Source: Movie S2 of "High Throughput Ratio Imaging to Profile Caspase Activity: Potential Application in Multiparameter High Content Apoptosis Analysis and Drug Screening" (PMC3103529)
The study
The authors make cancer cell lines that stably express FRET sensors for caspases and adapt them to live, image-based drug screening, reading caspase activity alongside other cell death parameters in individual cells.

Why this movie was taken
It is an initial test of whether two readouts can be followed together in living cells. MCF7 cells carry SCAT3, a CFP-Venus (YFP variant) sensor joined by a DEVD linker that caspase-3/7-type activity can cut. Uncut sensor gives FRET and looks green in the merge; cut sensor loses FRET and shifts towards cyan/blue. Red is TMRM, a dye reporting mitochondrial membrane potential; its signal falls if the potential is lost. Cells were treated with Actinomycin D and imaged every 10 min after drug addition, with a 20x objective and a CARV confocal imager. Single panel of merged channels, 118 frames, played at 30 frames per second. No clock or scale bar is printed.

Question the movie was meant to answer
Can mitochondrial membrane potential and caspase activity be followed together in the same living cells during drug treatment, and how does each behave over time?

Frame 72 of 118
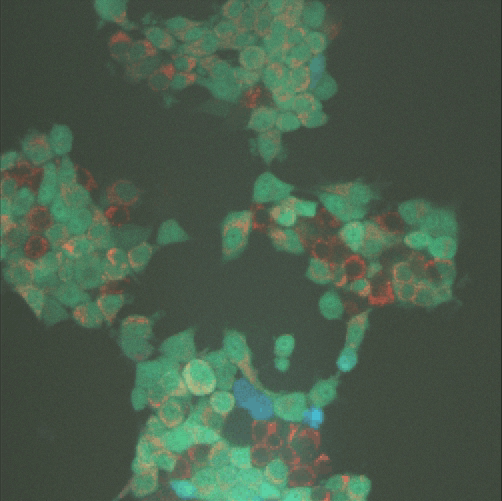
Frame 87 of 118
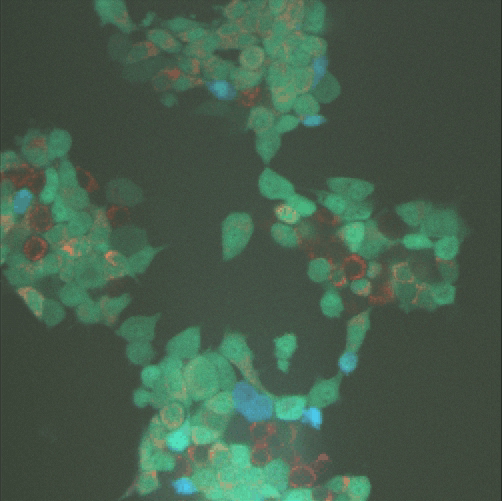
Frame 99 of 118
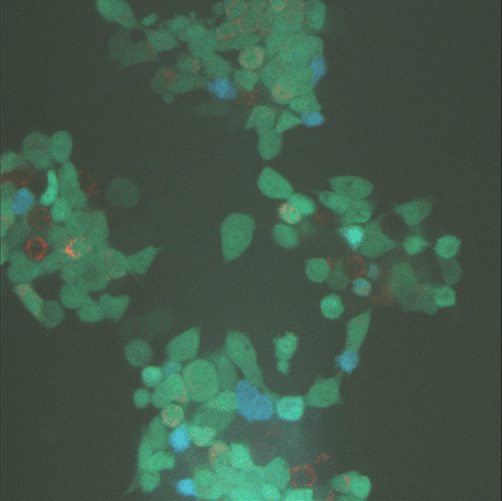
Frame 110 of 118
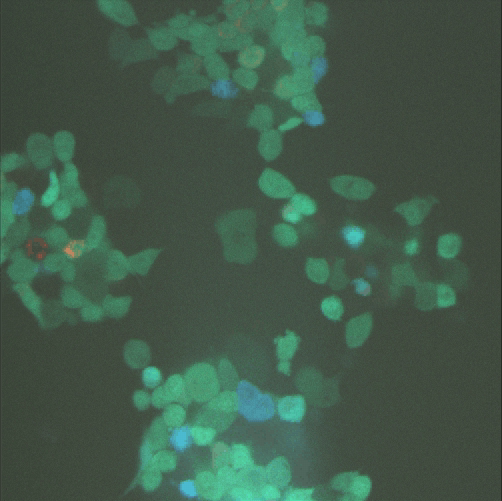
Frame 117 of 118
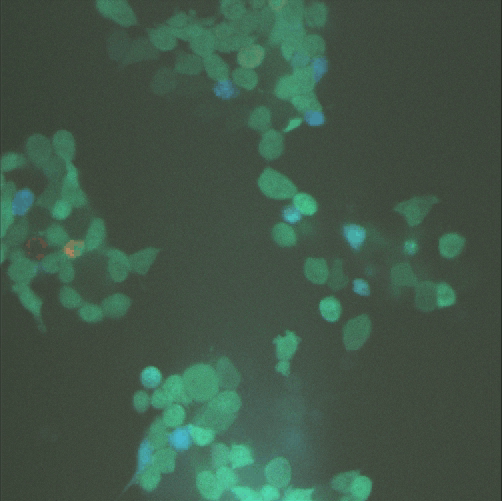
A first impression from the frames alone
Adjacent cells lose their sensor in sequence, regardless of caspase state. Seen: the wedge-shaped margin cell and the bridge cell swell by frame 107 and are nearly empty by 110, while the low-FRET bridge cell empties. The patch touching the wedge cell fades at about 113, and the intermediate-FRET cell between patch and bridge is gone by 117. Contiguous cells of high, intermediate and low FRET therefore go within under two hours. Inference: lysis could spread by contact or released factors, as in propagating necrosis, or linked cells could share ionic and energetic failure. Shared time of drug action or local lifting from the focal plane could also produce it.

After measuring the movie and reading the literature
Dying cells burst without detectable neighbour-to-neighbour spread
Late in this single drug-treated field, 27 of 74 sampled cells lost their fluorescent sensor, cut or uncut, but neighbouring cells did not lose it closer together in time than chance, so the movie gives no evidence that death spreads.

What cannot be tested comes first: there is no impermeant dye, z-stack, inhibitor or second field, so neither membrane rupture nor any mechanism of spread can be shown from this movie.

What is seen is clear. Five cells along the inner edge of the lower island and its bridge, of high, intermediate and low FRET, lose their sensor at frames 105, 106, 108, 113 and 115. The stage is steady, other cells keep their brightness, and only the last frame is a repeat. Swelling before loss was measured in three high-FRET cells; total signal held in two of them and fell by 12% in the third. The low-FRET bridge cell showed no clear swelling, and another low-FRET cell at this site may have detached. Rupture is thus the likely cause for the green cells, and less certain for the low-FRET ones.

Does loss pass from cell to cell? Of 74 hand-marked cells, 27 lost sensor. Neighbouring lost pairs were 6.6 frames apart against 6.95 when shuffled (p=0.43), and lost cells were not grouped (p=0.52). An earlier loss did not make a neighbour go next within 6 frames (6 against 8.4 expected). A corrected set, 26 of 72, agrees. Two results lean the other way without reaching significance: 11 against 8.5 next-in-line losses within 60 px and 3 frames (p=0.22, or 0.13 within islands), and a largest cluster of 6 against 4.5 (p=0.20). The test finds simulated spread in 98% of runs when 42% of losses are secondary, but in only 72% when 22% are. Rare triggering remains possible.

Within the chain, the two ends go first and the middle later, five adjoining cells still hold sensor at the end, and one isolated cell swells and empties in the same way. Caspase state is unsettled: 5 of 8 low-FRET against 22 of 66 other cells emptied (p=0.13). Movie S1, with another drug and optics, shows almost no loss, a confounded comparison.

The paper's text on this movie does not mention emptying, although Figure S2 at 20 h has an arrow on an already empty position. A later paper reads loss of the soluble probe as primary necrosis if uncut and secondary necrosis if cut. Spread is documented for ferroptosis, but its clustering is not found here. The ordinary reading, scattered late lysis, is enough for this field.

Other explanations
1. Contact or diffusible spread, ferroptosis-like: about 8%. For: the 5 cells go within 10 frames; two weak leanings above. Against: no space-time excess, 5 surviving neighbours, one isolated cell doing the same.
2. Shared ionic or energetic failure of linked cells: about 4%. Same counts against; no marker of junctions.
3. Focal lifting or detachment explaining the chain as a whole: about 8%. For: one low-FRET cell (315,417) changes shape and vanishes over about f95-97; no z-stack. Against: clear outlines, enlargement with near-constant total signal in 2 of the 3 measured cells, neighbours unmoved.
4. Bleaching or drift: excluded as main cause; 47 of 74 sampled cells did not meet the loss criterion, and shift is 0 to 0.1 px.
5. FRET state: low-FRET 5 of 8 lost, others 22 of 66, p=0.13. Both kinds empty, but 'regardless of caspase state' is not established; the numbers lean towards low-FRET cells emptying more often.

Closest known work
PMC5253725 (passages opened), nearest: cells with a soluble DEVD FRET probe that lose it without ratio change are called primary necrosis; sudden release after cleavage, secondary necrosis; usually 45 min to 3 h after caspase activation. Same: probe type, readout, enlarged cells, both FRET states. Differs: other drugs (valinomycin, CCCP, H2O2), mito-DsRed, no neighbour timing in the passages read. Left as new: only a negative neighbour test in one actinomycin D field.
PMC11947162 (passages opened): ferroptosis spreads to touching cells with clustering; no such clustering here.
PMC11639682 (passages opened): ferroptotic waves at about 5.5 um/min; no front here.
PMC5216131, PMC12697764 (search openings only): secondary necrosis after caspase activation.

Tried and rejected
Pixelwise step-loss map: locates events but includes moving edges. Automatic watershed merged dense islands, so ROIs were placed by hand. Total signal after about f108 is unreliable because masks grow into background. Fixed-threshold areas merge with neighbours in most cells. Released sensor in the medium: no rise in the gap or at right, nor below the patch; the rise above the cyan cell (about 16 at f103 to 33 at f108) coincides with a swelling bleb, so leakage into the medium is not shown. The first test set missed two late losses, at (250,478) and (51,183), and had only 3 top-island cells, all lost; the corrected set gives the same answer.

